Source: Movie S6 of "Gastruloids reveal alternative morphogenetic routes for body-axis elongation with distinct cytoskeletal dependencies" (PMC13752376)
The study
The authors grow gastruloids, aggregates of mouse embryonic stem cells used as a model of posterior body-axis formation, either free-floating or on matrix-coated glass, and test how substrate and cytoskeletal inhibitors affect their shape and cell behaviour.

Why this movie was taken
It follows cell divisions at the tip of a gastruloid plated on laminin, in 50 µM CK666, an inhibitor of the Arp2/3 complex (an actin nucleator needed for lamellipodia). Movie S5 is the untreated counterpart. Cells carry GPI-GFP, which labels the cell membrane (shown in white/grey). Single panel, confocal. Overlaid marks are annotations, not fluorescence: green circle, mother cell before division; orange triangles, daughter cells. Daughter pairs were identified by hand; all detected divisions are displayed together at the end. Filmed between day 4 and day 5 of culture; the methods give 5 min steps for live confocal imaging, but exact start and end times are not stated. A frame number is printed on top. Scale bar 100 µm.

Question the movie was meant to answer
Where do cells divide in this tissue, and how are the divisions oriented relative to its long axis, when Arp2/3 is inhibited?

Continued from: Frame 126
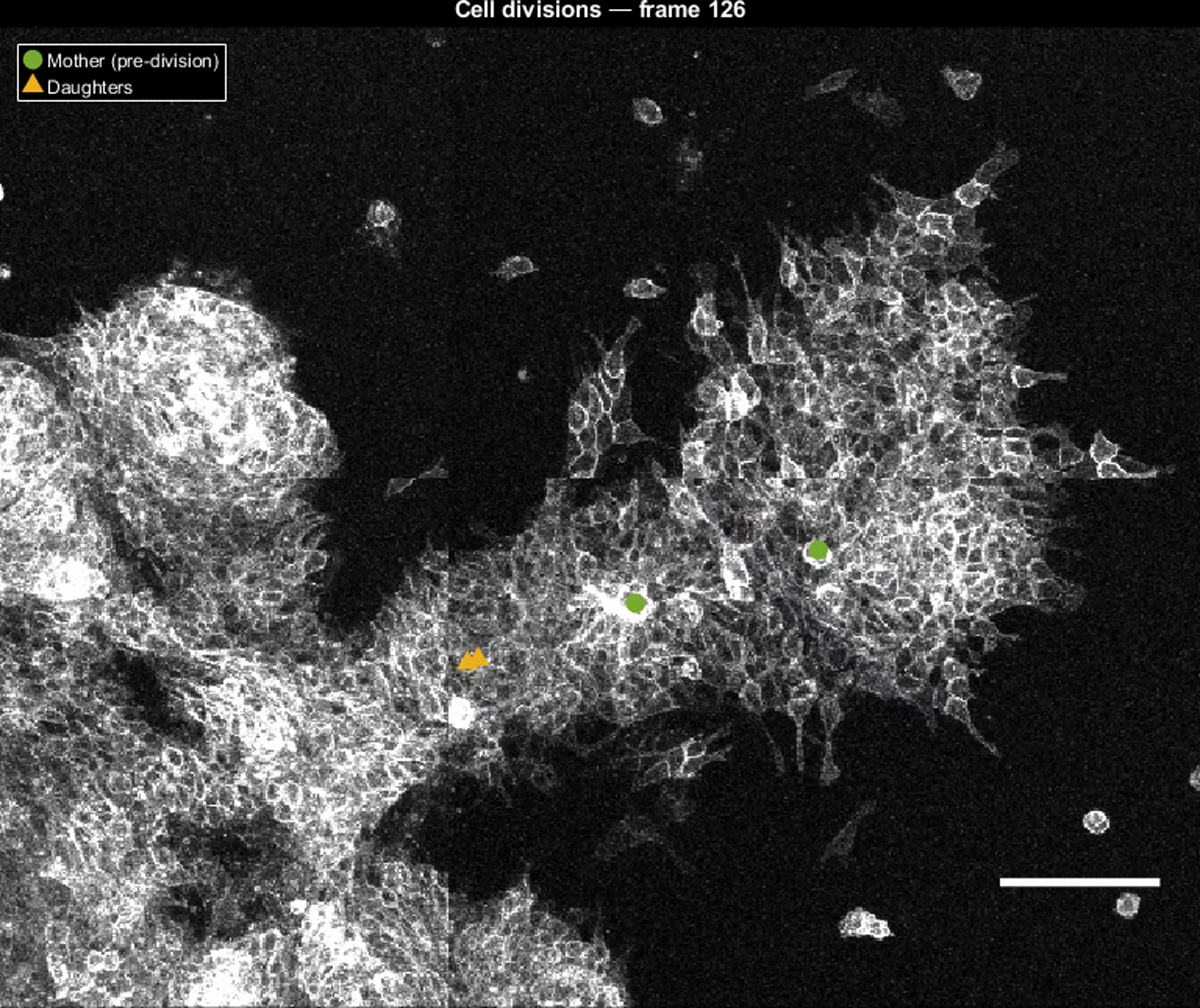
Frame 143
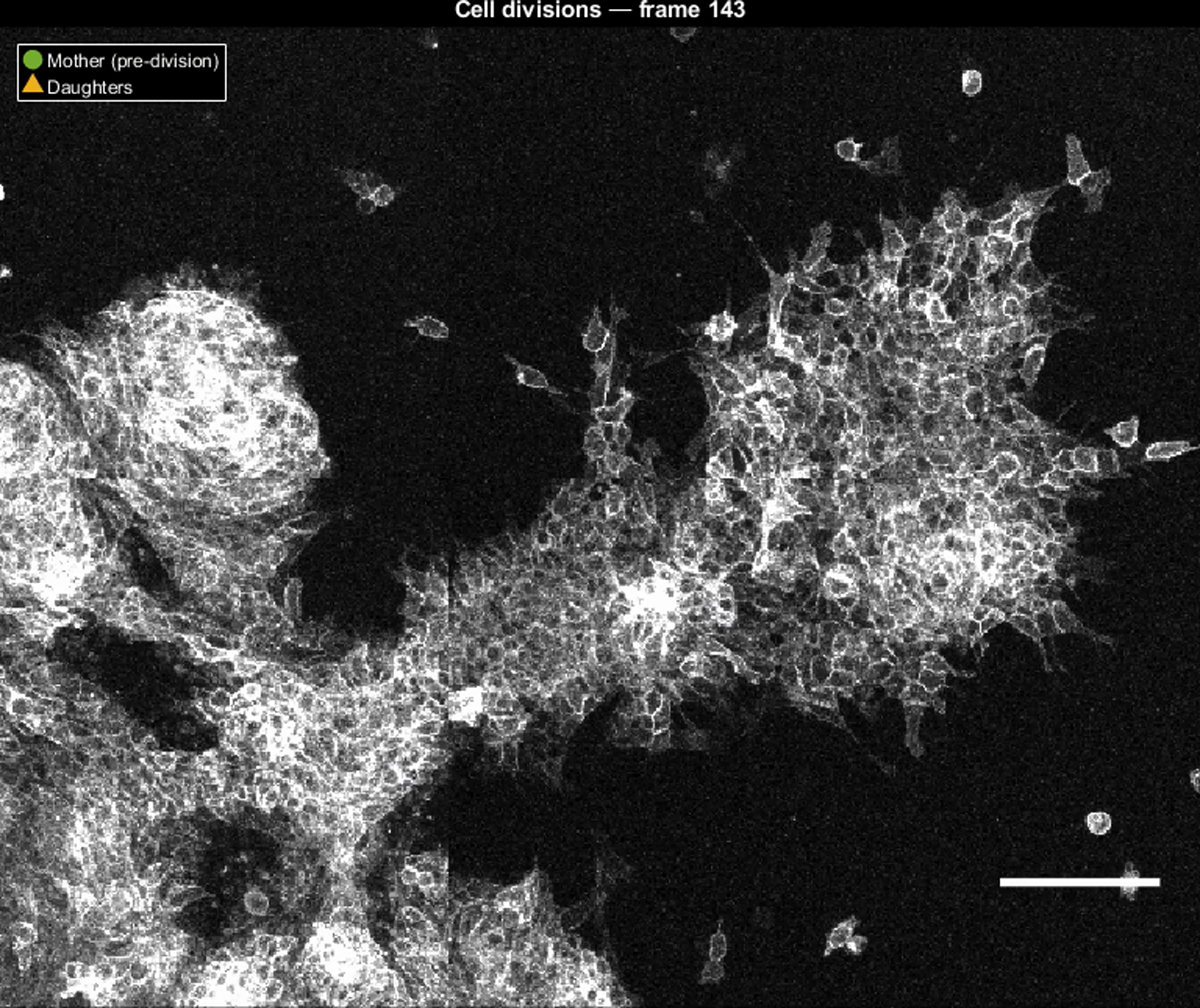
The neck continues to be drawn toward the tip, but unevenly: its star-shaped cluster advances about 30 µm more, at a pace similar to before, while a bright group at the neck's base moves less than half as far. The distal neck is therefore probably stretching, consistent with a pull from the tip, though cells added by division could also contribute. Strain shows in the body too, where the dark gap beneath the upper lobe widens and the cells bordering it look drawn out.

At the upper distal corner the tissue reaches further out, tethered by a thin process to its leading cells, and the distal margin as a whole gains about 20 µm. The shed island, now a narrow file, appears to rejoin the neck, so its separation was not final.

Ten pairs are marked, and seven of them lie in the cluster or the tip, including the upper and distal tip. None lies close to the axis: six are oblique and four nearly across it. So small a run need not mean a change from the broad spread seen before. One rounded tip cell stays ringed for many frames without being marked, so rounding alone is not proof of division.

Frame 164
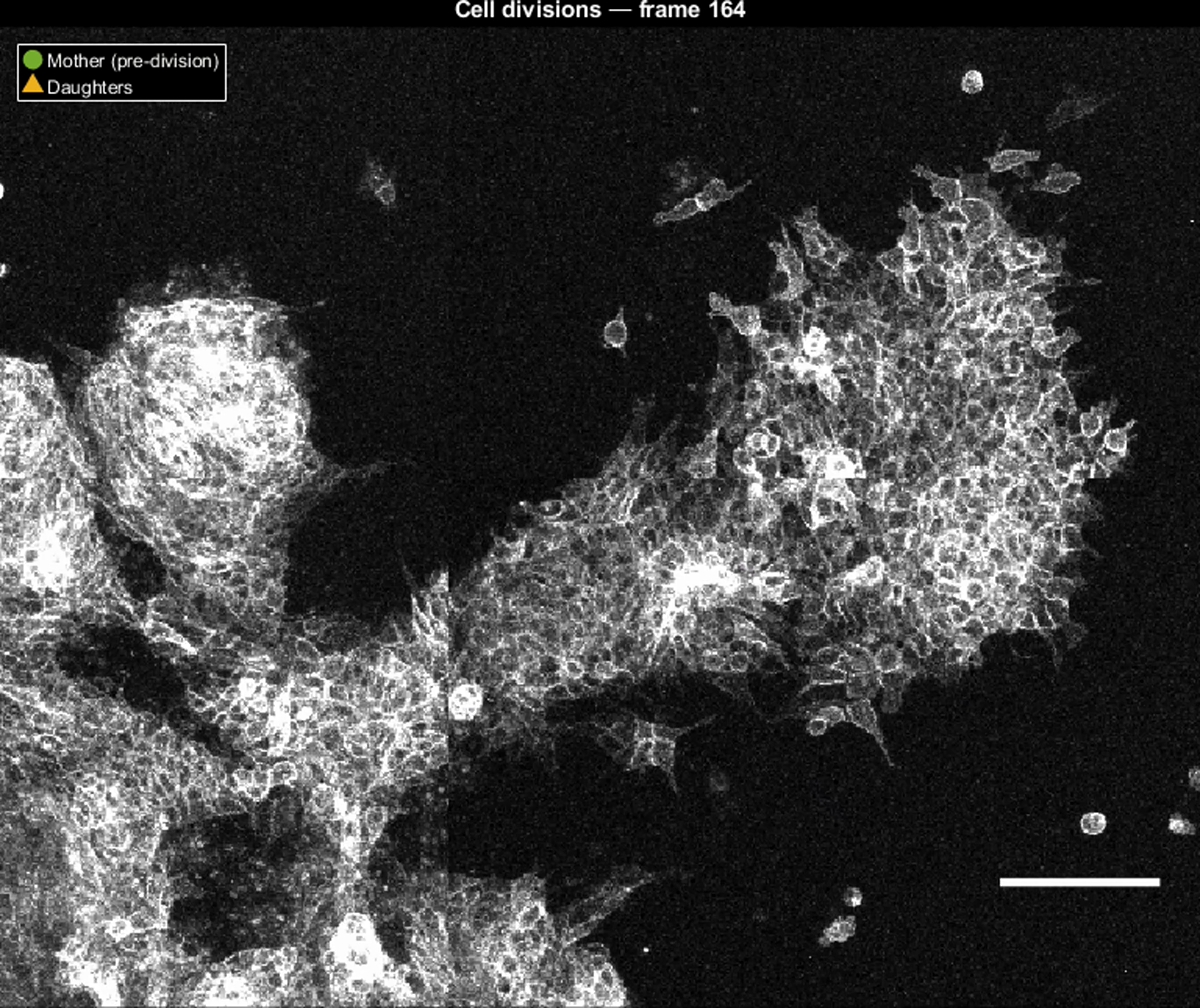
The neck keeps flowing into the tip faster than the tip's front moves. Its star-shaped cluster advances about 35 µm and draws out along the axis, while the bright group at the neck's base stays put; their spacing grows by roughly a fifth, supporting my earlier stretching idea, unless that group merely rests on the tissue. Because the distal front gains little, the tissue between cluster and front must shorten or thicken. There, a long bright strand shortens and gathers into compact clumps, probably through contraction, though cells piling up would look similar.

The file of cells is drawn into the upper neck, filling the notch beside the tip and leaving a round cell behind. At the lower neck a small group detaches, and at the upper distal corner the leaders break free. In the body, a gap widens, which fits tension.

Ten pairs are marked, and five of them lie in the distal tip, so cells there divide as well as move; the others are in the base, neck, cluster, proximal tip and at the tip's lower margin. Four lie near the axis, three are oblique and three steep to it, keeping orientation mixed.

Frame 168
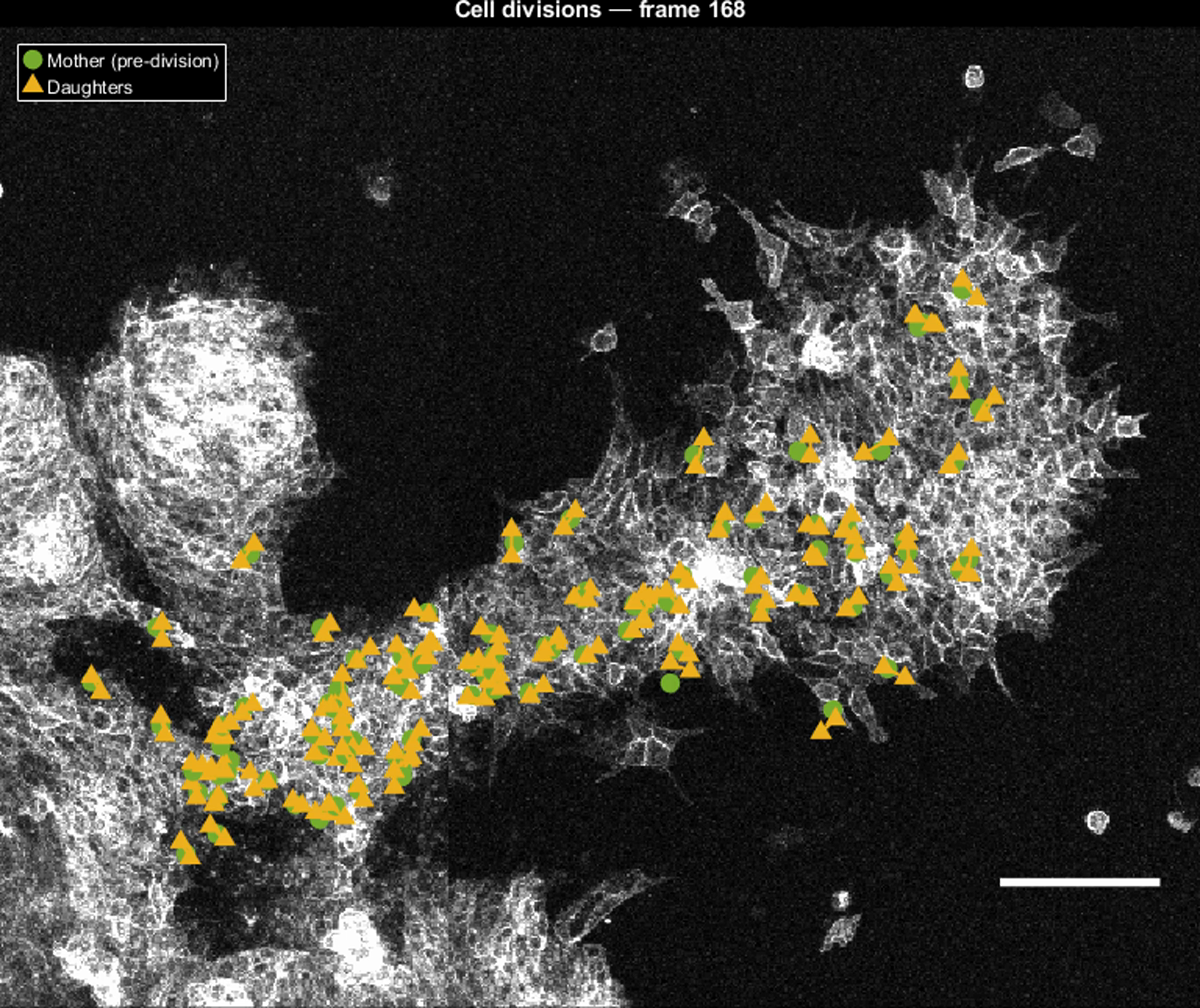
Proliferation proves widespread along the axis but uneven. Marked divisions are densest at the base, where there are about three times as many per tissue area as in the tip, with the neck between. They continue through the proximal and distal tip at similar density for the area each part occupied over time, but are scarce in the outer 40 µm of the tip's rim. The final map makes the distal part look emptier than it was, because marks stay where cells divided while the tip reached its outermost ground only late; for the same reason some marks lie over gaps or bare matrix. The high count at the base need not mean a higher rate per cell, because cell number and ease of detection also differ, and the nearly unmarked dense body was probably not fully scored.

Daughter pairs show no preferred direction: of 86, 26 lie within 30° of a straight line along the tip, 33 between 30° and 60° and 27 nearly across, close to the even split chance would give. With Arp2/3 inhibited, oriented division therefore looks unlikely to be the main driver of elongation here. In the untreated Movie S5 the 68 pairs lean slightly toward the axis (27, 24 and 17), too weakly to establish a drug effect.

Meanwhile the upper tip's bright cells gather into a compact clump, probably by contraction, as neighbouring margin cells extend long processes.

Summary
The gastruloid spreads on laminin while its cells divide, adhere, pull and rearrange, and all of this continues with Arp2/3 inhibited. At frame 1 a loose tip already projects from a dense body, and its margin cells extend narrow processes, probably built from unbranched actin. The tip advances throughout: about 50 µm by frame 64, mostly while reshaping, then faster up to about frame 143, and little after that. Its main outer margin ends roughly 150 µm beyond its starting position. A star-shaped cluster, visible in the neck from about frame 64, travels about as far toward the tip, the neck draws out, and gaps open in the body, which fits tissue under tension. Cells leave the margin singly and in groups, and one group rejoins. Divisions are marked at a fairly steady rate, about six an hour. Movie S3 shows the same gastruloid frame for frame with a clock, which gives 5 min per frame and 14 h in all. In the untreated Movie S5 another tip also advances, by about 100 µm over as many frames, and divides. CK666 therefore does not stop either process, but one gastruloid per condition cannot show a change in rate.

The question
The movie answers this largely. Location: 86 daughter pairs are marked from base to distal tip. Density per tissue area is highest at the base, about three times that of the tip, with the neck between. Proximal and distal tip are similar, and only the outer rim is sparse. Divisions are not confined to a growth zone at the tip. Rates per cell remain unknown, because cell density and ease of detection vary, the dense body was probably not fully scored, and tissue moved after earlier marks were placed. Orientation: 26 pairs lie within 30° of the long axis, 33 are oblique and 27 nearly across, indistinguishable from random. Untreated Movie S5 gives 27, 24 and 17 of 68, a weak axial lean that chance could explain, so a CK666 effect on orientation is not established. A bias relative to the local, curved axis could still be hidden.

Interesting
The neck cluster moves toward the tip faster than the front advances late in the movie. The tip may pull the neck, or the body may push it. I am confident of the movement but not the cause. Laser cuts across the neck, with traction-force imaging, would separate pull from push.

Cells converge into a star-shaped cluster (frames 64–168), a rosette-like island (around frame 106) and a compact tip clump (frame 168). In untreated Movie S5 bright foci along the tip's midline join into a long, lumen-like line, so the cluster may be a shorter counterpart rather than a product of the drug. Neural rosettes are likewise cells arranged radially around a lumen (PMC7593581). Confidence is moderate for convergence and low for polarity, since piling up looks similar. Staining for ZO-1, Par3 and phospho-myosin, z-stacks and acute blebbistatin would test this.

The body's upper lobe rounds up while clefts widen beside and beneath it (frames 43–168). Cohesion and cortical tension may be overcoming adhesion to laminin, like tissue dewetting. Confidence is moderate; cell death or movement out of focus could also open gaps. Varying laminin density, blocking integrin or E-cadherin, and a death marker would discriminate.

